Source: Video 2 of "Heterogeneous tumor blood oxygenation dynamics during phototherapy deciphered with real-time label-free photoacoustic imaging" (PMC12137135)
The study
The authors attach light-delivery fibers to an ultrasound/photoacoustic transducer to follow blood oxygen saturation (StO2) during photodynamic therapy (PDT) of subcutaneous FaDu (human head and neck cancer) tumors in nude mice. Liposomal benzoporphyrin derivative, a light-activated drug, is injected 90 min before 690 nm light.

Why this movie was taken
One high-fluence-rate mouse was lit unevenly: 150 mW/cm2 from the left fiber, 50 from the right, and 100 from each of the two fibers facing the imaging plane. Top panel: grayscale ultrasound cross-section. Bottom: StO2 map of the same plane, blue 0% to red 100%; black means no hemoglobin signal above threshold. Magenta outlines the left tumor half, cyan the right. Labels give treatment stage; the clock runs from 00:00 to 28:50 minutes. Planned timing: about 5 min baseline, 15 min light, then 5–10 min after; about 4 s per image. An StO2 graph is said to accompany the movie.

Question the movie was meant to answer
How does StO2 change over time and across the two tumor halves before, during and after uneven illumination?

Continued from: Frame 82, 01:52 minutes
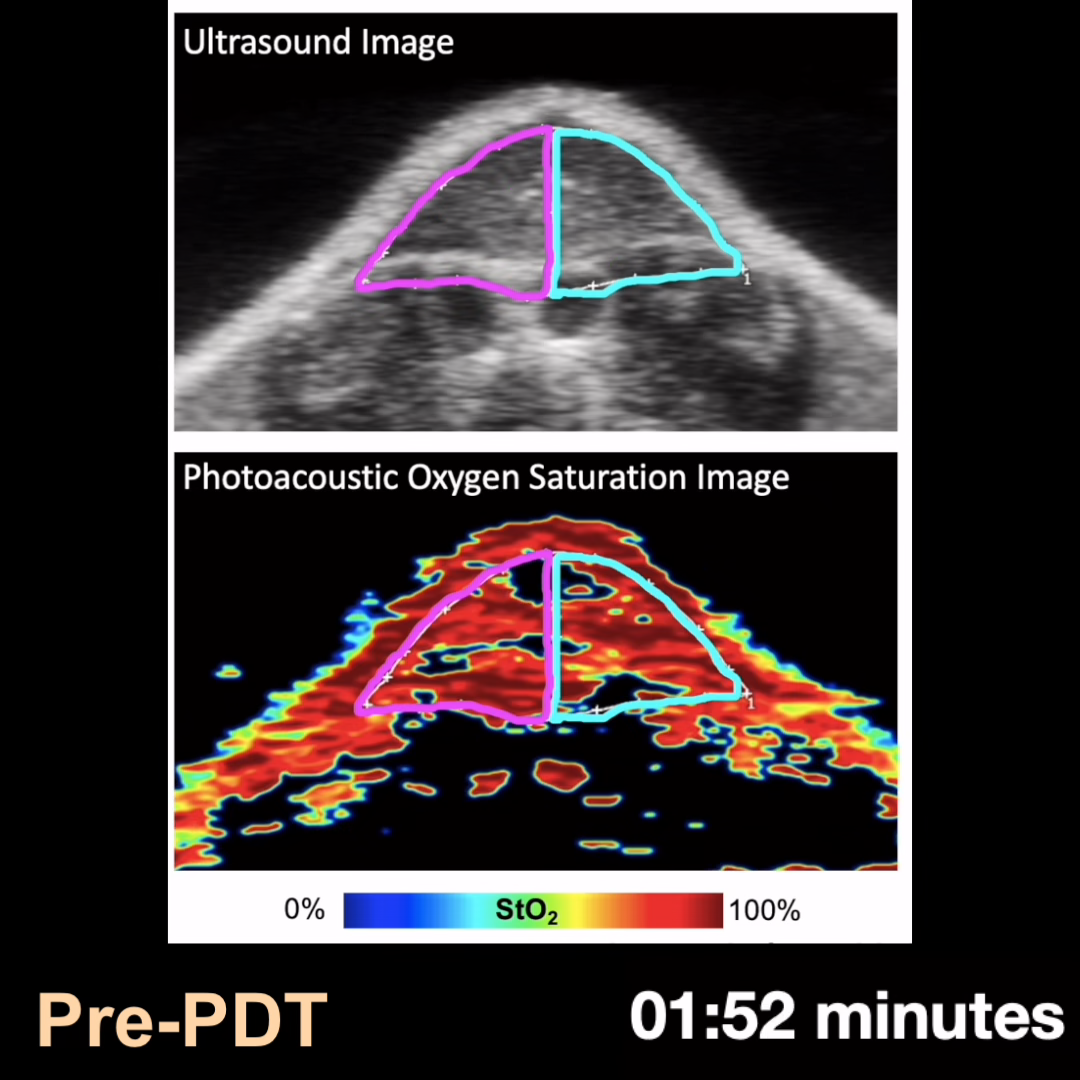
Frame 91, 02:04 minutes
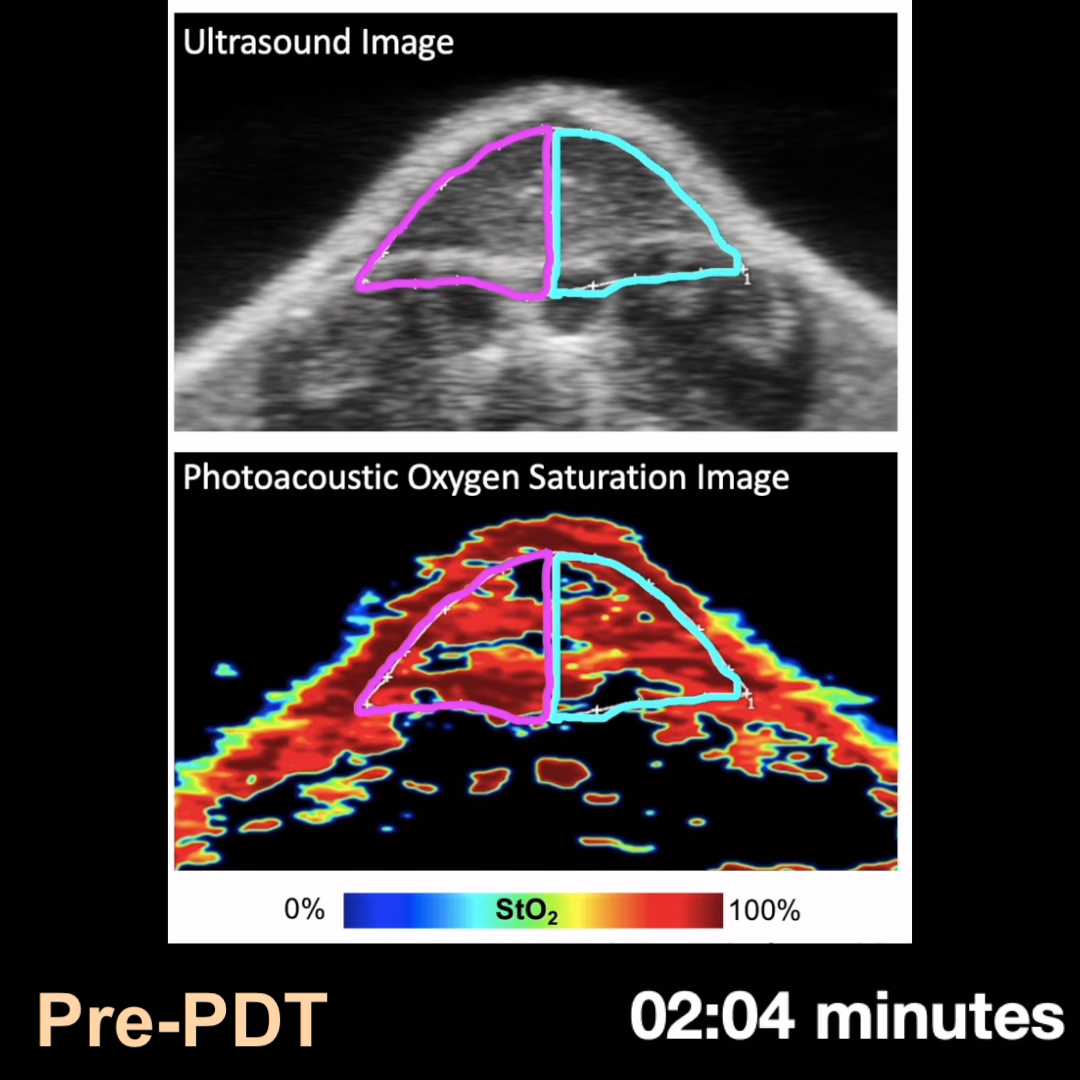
The tumor's blood stays highly saturated while the mouse lies more quietly, each half averaging about 92%. The skin and the bright layer at the tumor base rise only very slightly on ultrasound over these 12 seconds. Most of each half reads high to near maximal, with only a few intermediate streaks persisting around the midline. The raised posture is therefore usable for comparing the halves, though not yet proven stable.

The signal-free pockets alter their outlines from image to image, and the small one near the left base opens slightly, but the area of detectable hemoglobin in the left half stays near 80%. Blood beside the pockets does not desaturate, so these are not signs of local oxygen depletion. Their margins probably carry little hemoglobin and flicker across the threshold as the tissue settles; real loss of blood volume is not needed to explain them. Low-reading fringes persist along the outer skin of both flanks, where weak signal makes StO2 least reliable.

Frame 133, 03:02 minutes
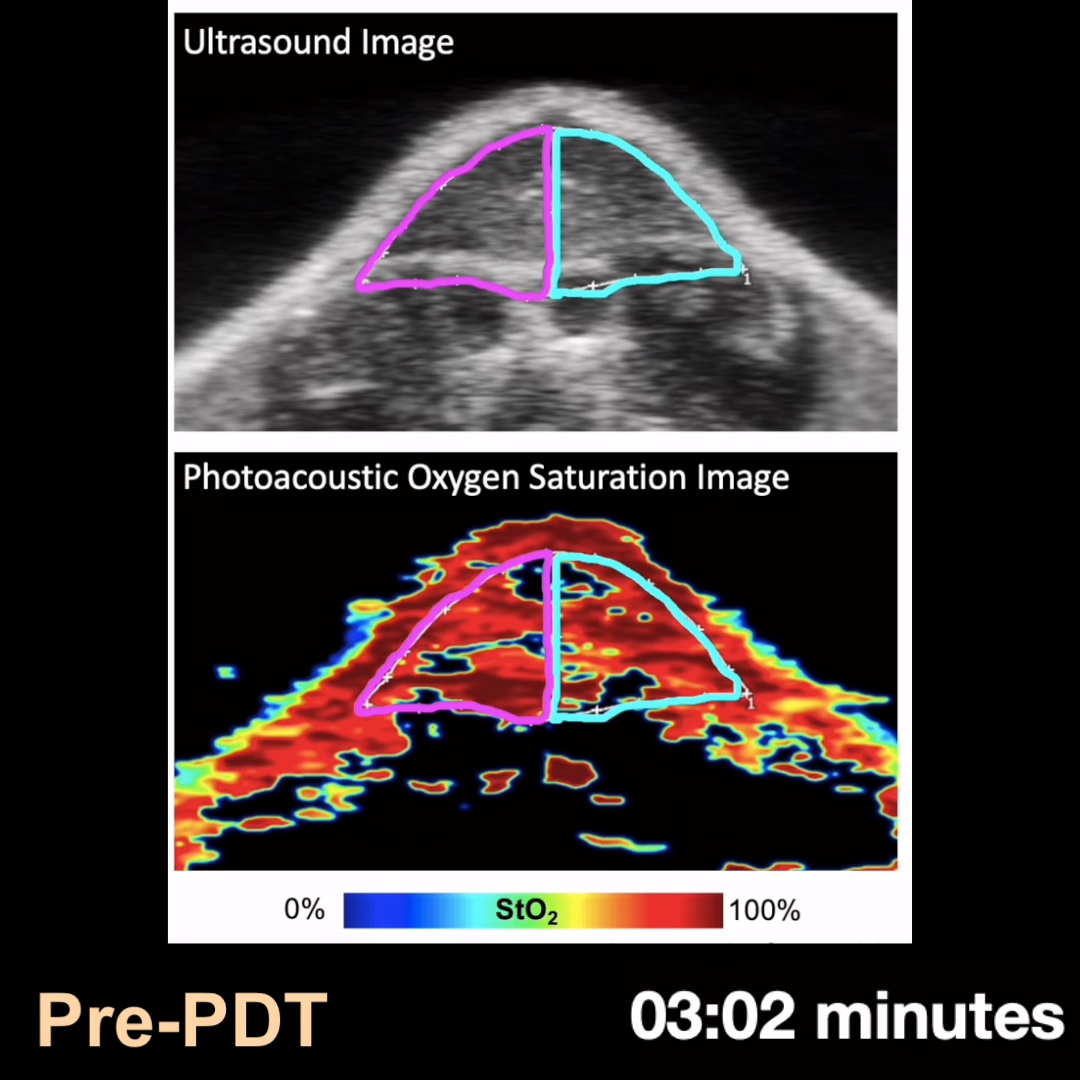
The tumor's blood holds a near-steady balance between oxygen delivery and removal for almost a minute, with both halves averaging about 92%. The early rise has levelled off, so the host's circulation and breathing have probably settled. The drug-loaded tissue shows no progressive desaturation without treatment light, so neither the drug in the dark nor the imaging pulses cause a detectable loss of oxygen here.

The body itself does not stay put: after reaching its highest position around 02:13–02:40, it begins to sink slowly back. The lower midline pocket in the left half merges with its neighbor, separates and changes outline, while the signal-free area there ends close to where it began. That argues against a real change in blood volume; weak hemoglobin signal hovering around threshold in slowly moving tissue fits better. Intermediate readings spread a little along the outer flanks but not into the tumor halves, which stay closely matched before uneven light.

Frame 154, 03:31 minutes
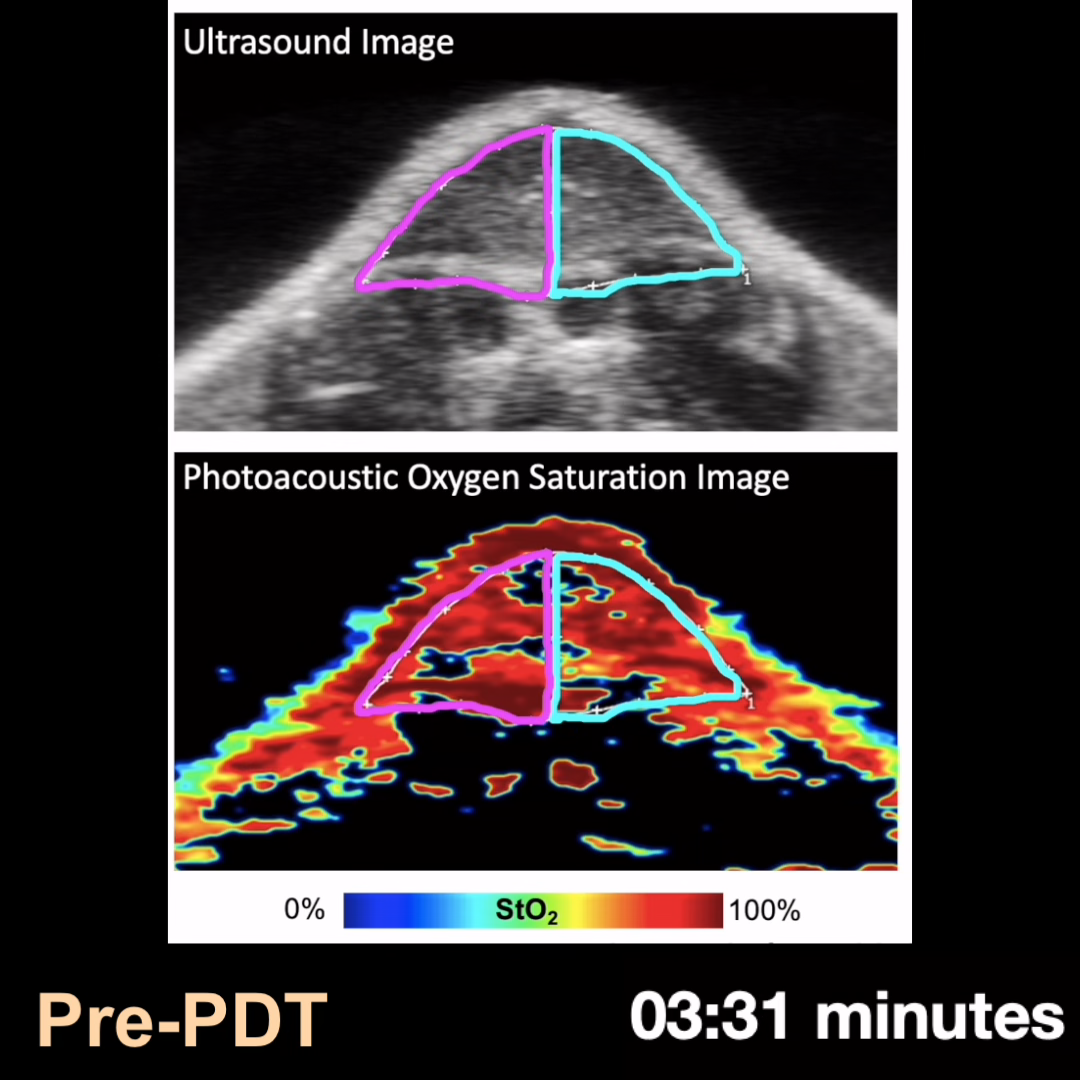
The mouse's body keeps sinking slowly from its raised position, while the tumor's blood holds a high average saturation in both halves. The skin crest and the tumor's fine echoes drift down together, and the pockets and the intermediate band around the lower midline travel down with them through the fixed outlines. The lower inner part of the right half drops from about 83% to 78% as this band returns to it. Since the same area read about 78% in the first minute, tissue moving back into place explains the drop better than a new fall in oxygen.

The left lower pocket rejoins into one wider gap, and signal-free area there grows by less than a tenth. Slow fluctuation in red-cell filling could do this; in other tumors, flow through individual vessels waxes and wanes over minutes. With the tissue moving, though, weak signal crossing the threshold is simpler.

The flanks drift toward intermediate StO2, on both sides. Because this precedes treatment light, any later left–right difference needs comparison with this uneven surrounding baseline.

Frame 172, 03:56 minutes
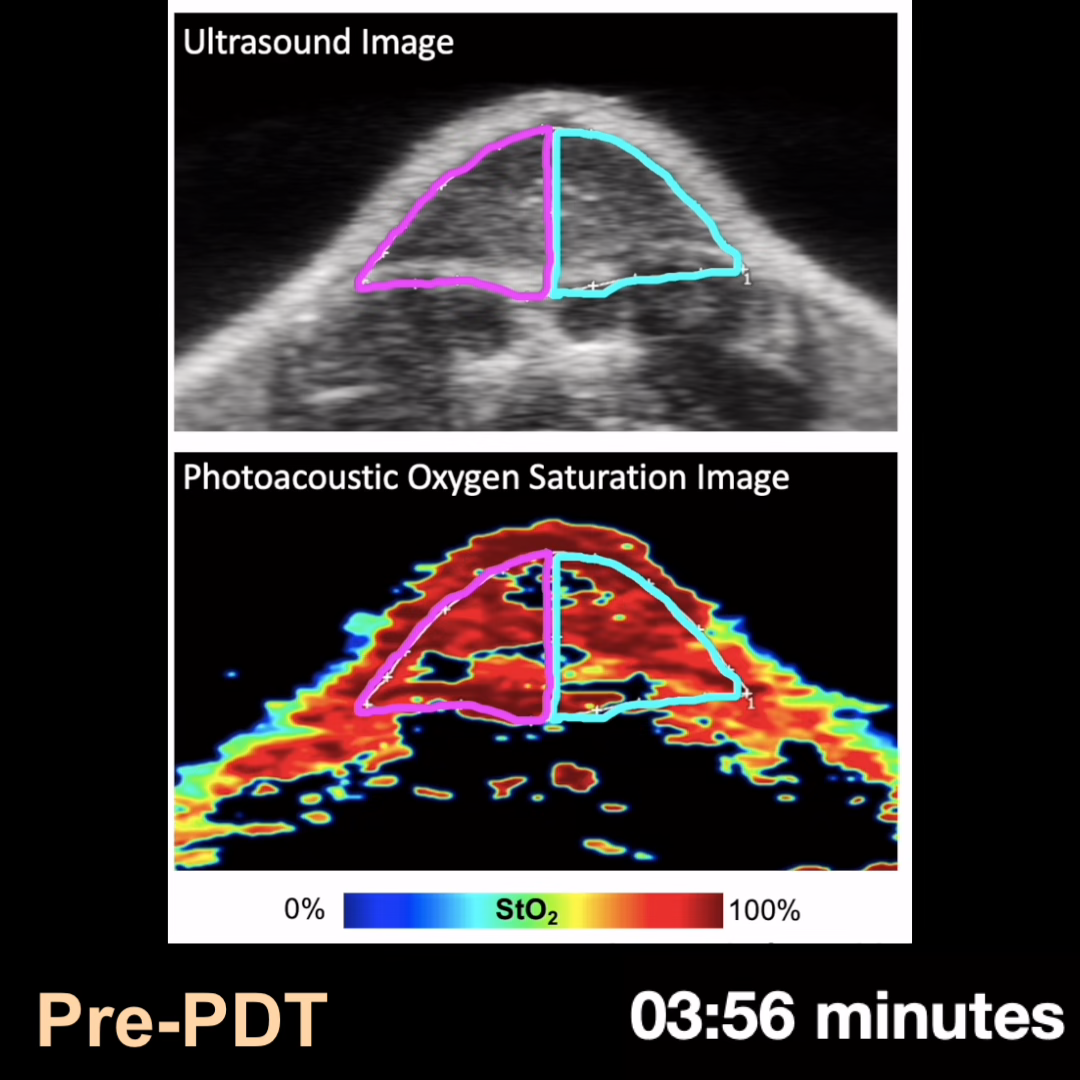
The tumor's blood stays highly saturated while the mouse continues to settle back. Most of the left half and the upper right half read near maximal and edge a little higher, whereas the lower inner right half stays near 78%, with intermediate streaks near the midline and toward the lower outer edge. This lower right-sided patch does not deepen, and the same region read similarly in the first minute, before the body rose. It is therefore probably a standing feature that motion briefly displaced, not a new slowing of flow.

The lower left band loses a few points as the tissue sinks, and it borders the pockets, where weak hemoglobin signal makes StO2 less certain. On ultrasound the skin crest and tumor echoes are still descending, so local changes read through fixed outlines mix tissue position with oxygen. Both flanks remain intermediate in places, more so on the right. With no treatment light, photodynamic oxygen use cannot explain any of this. The halves are matched above but not below: the lower right reads lowest before uneven light begins.

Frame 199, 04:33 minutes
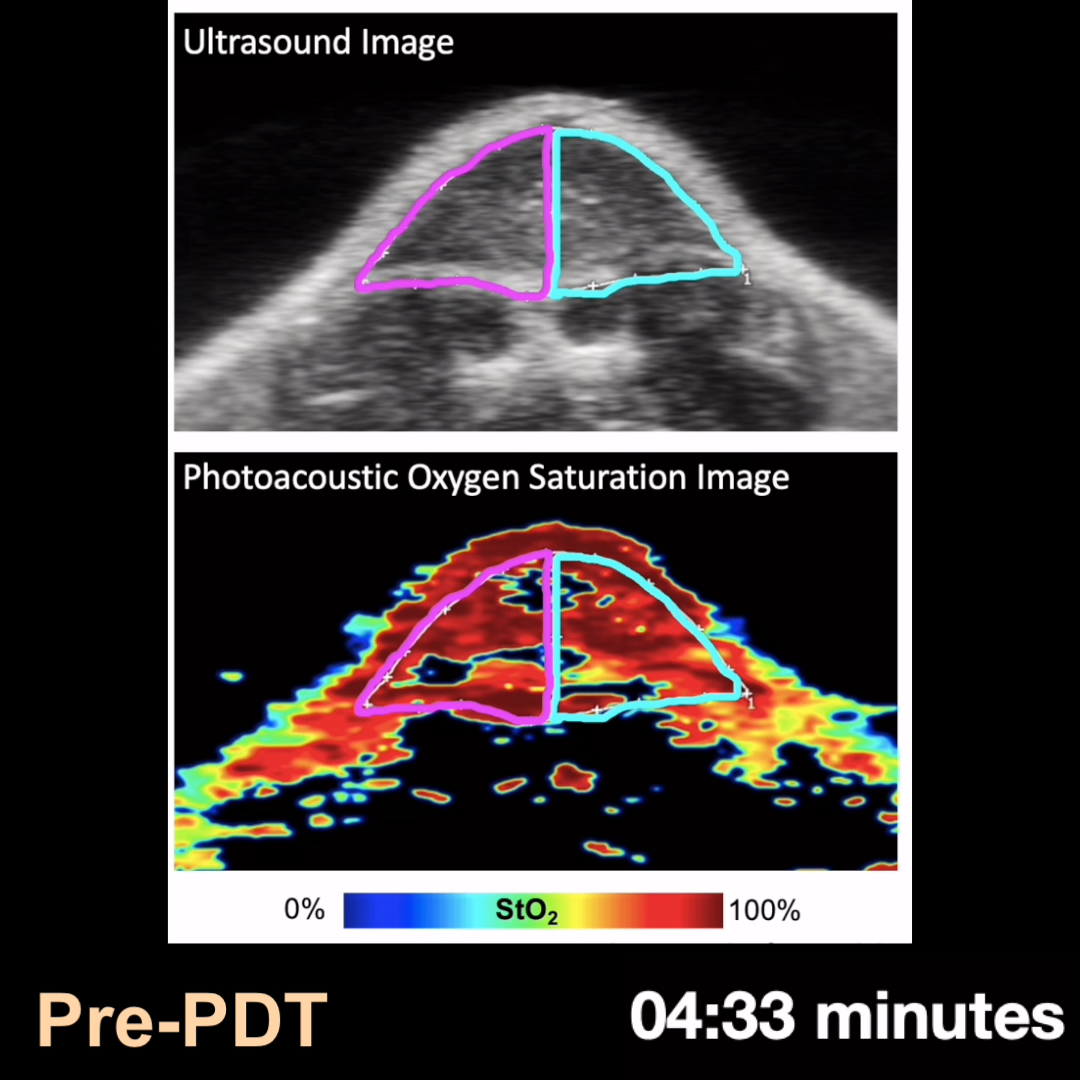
The tumor settles into the position it will be treated in, and its pre-light pattern becomes clear: the upper part of both halves averages about 95%, while an intermediate band crosses the lower midline, about 83% on the left and 78% on the right. The descent slows and nearly stops over this interval. The band keeps its saturation on the right and falls a few points on the left, partly as tissue slides through the fixed outlines. It could be a zone of slower flow and greater oxygen extraction, but it borders weak-signal regions, where StO2 can be biased.

Detectable hemoglobin retreats a little more at depth: the left lower pocket lengthens toward the outer edge, enlarging by about a tenth, while the right pocket's gap hardly changes. Blood above and below the left pocket remains mostly high, so oxygen depletion does not explain it; lower red-cell filling or fading signal could. The right flank slips to about 65%, extending the earlier asymmetry. With no treatment light, the low midline band and the right-sided flank difference belong to the baseline.

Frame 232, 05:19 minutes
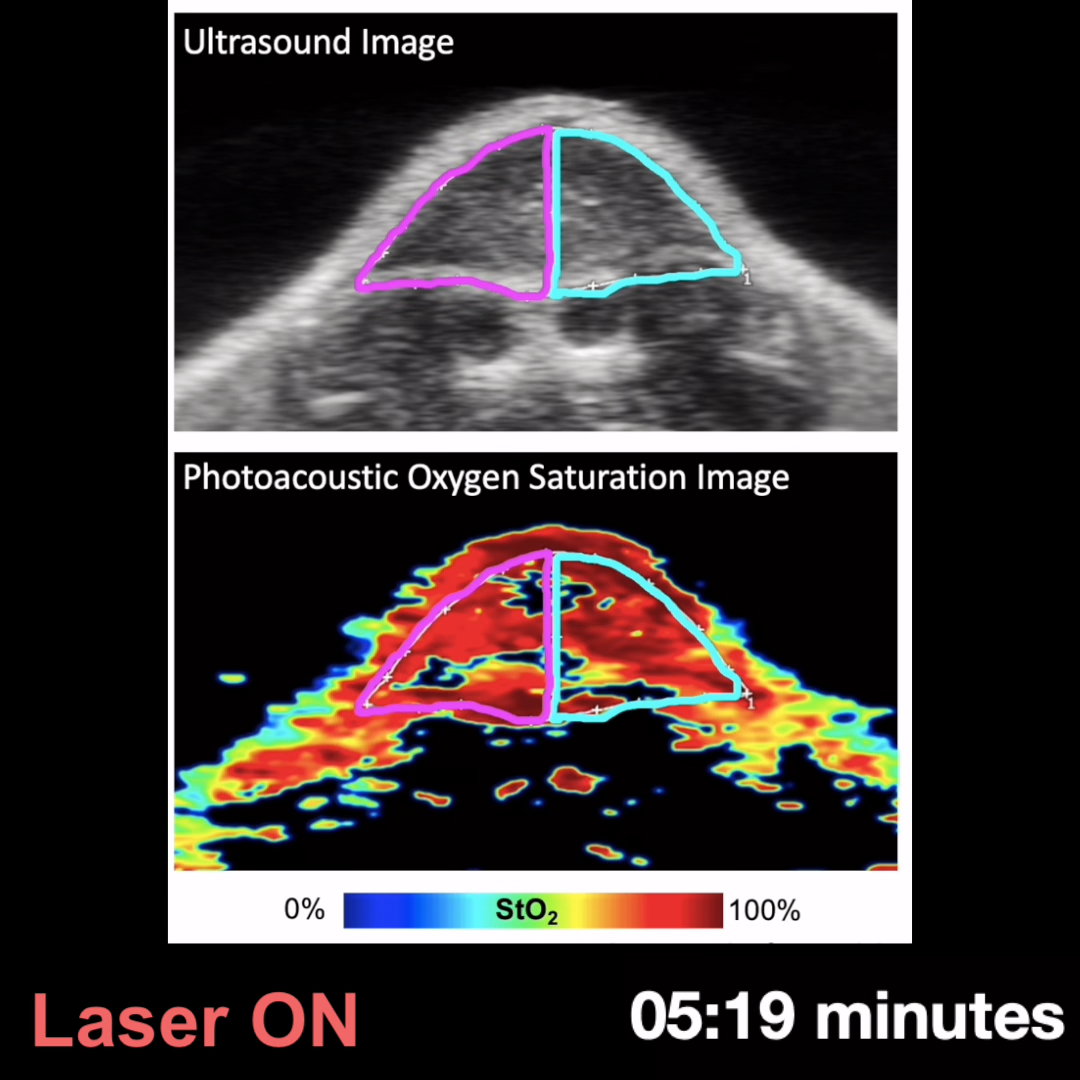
The tumor's left half begins to lose blood oxygen soon after the treatment light comes on. The laser label first shows at 04:58, and the pattern barely changes through 05:11. In the single image at 05:15 the upper left half slips from about 95% to 89%, and it holds there at 05:19. The left-side skin and flank dip by a similar amount, whereas the upper right half loses only about two points.

The left side faces the strongest fiber, so the bias fits photodynamic oxygen use: excited benzoporphyrin consumes oxygen in and around vessels, and red cells unload more to replace it. In Photofrin-treated mouse tumors, oxygen pressure also fell within the first minute of light (PMC2150183). Early vessel constriction could contribute, but StO2 cannot separate it. The still ultrasound anatomy argues against motion. However, a step within one image, with faint drops almost everywhere, could partly be an imaging change, so the loss needs to persist and grow.

The left lower pocket narrows in the same image as intermediate-saturation hemoglobin becomes detectable along it, so there is no sign yet of vessels shutting down there.

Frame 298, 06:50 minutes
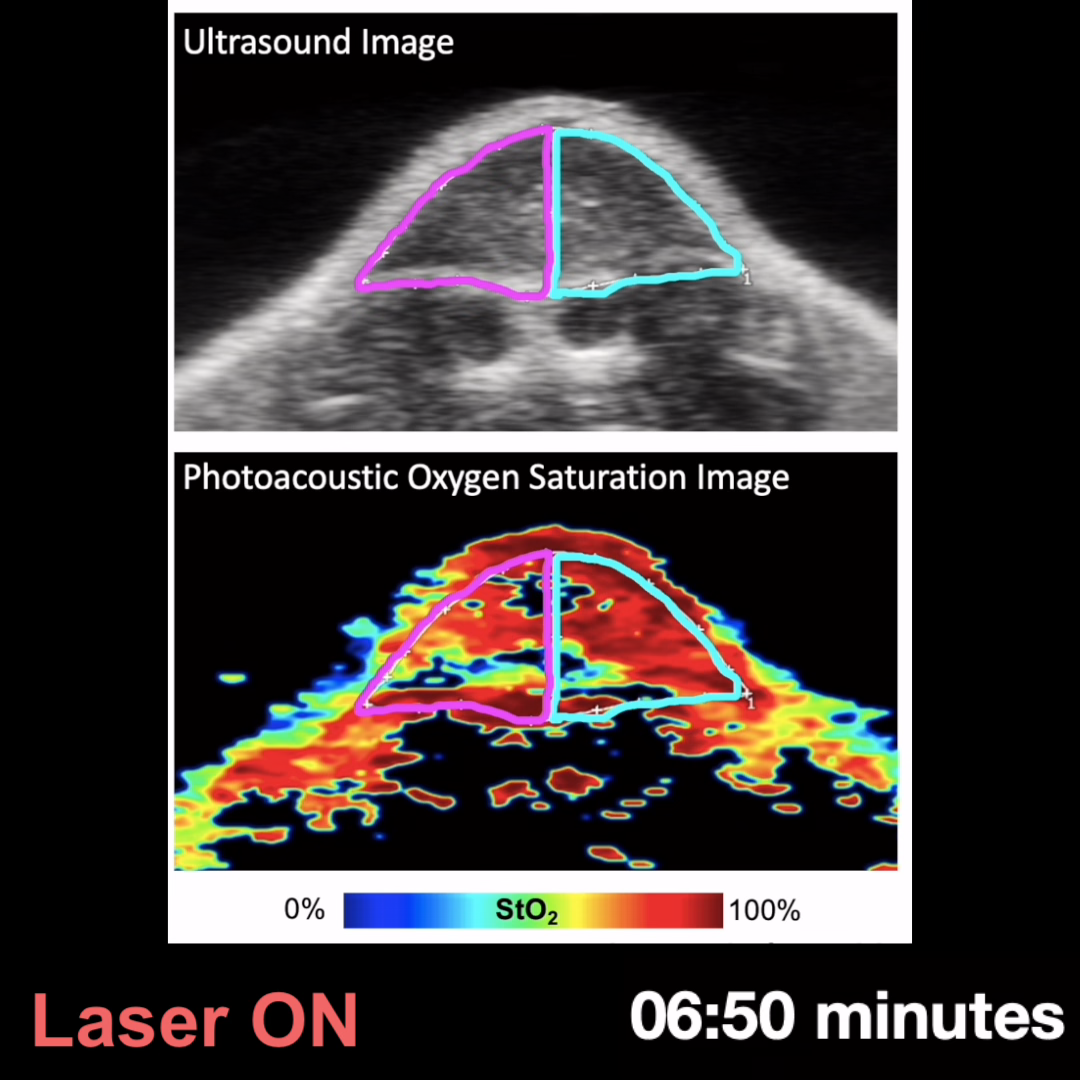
The tumor's left half keeps losing blood oxygen under the light, confirming that the earlier small drop was not a passing fluctuation. After holding level above the pocket for about half a minute, the loss builds gradually, taking the half's average from 88% to about 76%: saturation first falls along the lower pocket, then intermediate patches spread through the outer left half and adjoining skin, most clearly by 06:50. The upper right half stays high to near maximal, and the ultrasound anatomy barely moves, so a systemic fall or motion explains this poorly.

The side nearest the strongest fiber is therefore probably using oxygen faster than flow replaces it, though early constriction could add to the deficit. Hemoglobin remains detectable across most of the desaturating tissue, so widespread vessel shutdown is not evident. The left base stays near maximal, perhaps because host vessels supply it well or less treatment light reaches it.

The lower midline band also falls on both sides of the midline, by more than 20 points on the left and about 14 in the inner right half. Overlapping light probably contributes, since it falls faster than before light, but weak signal and an already low baseline make this less certain.

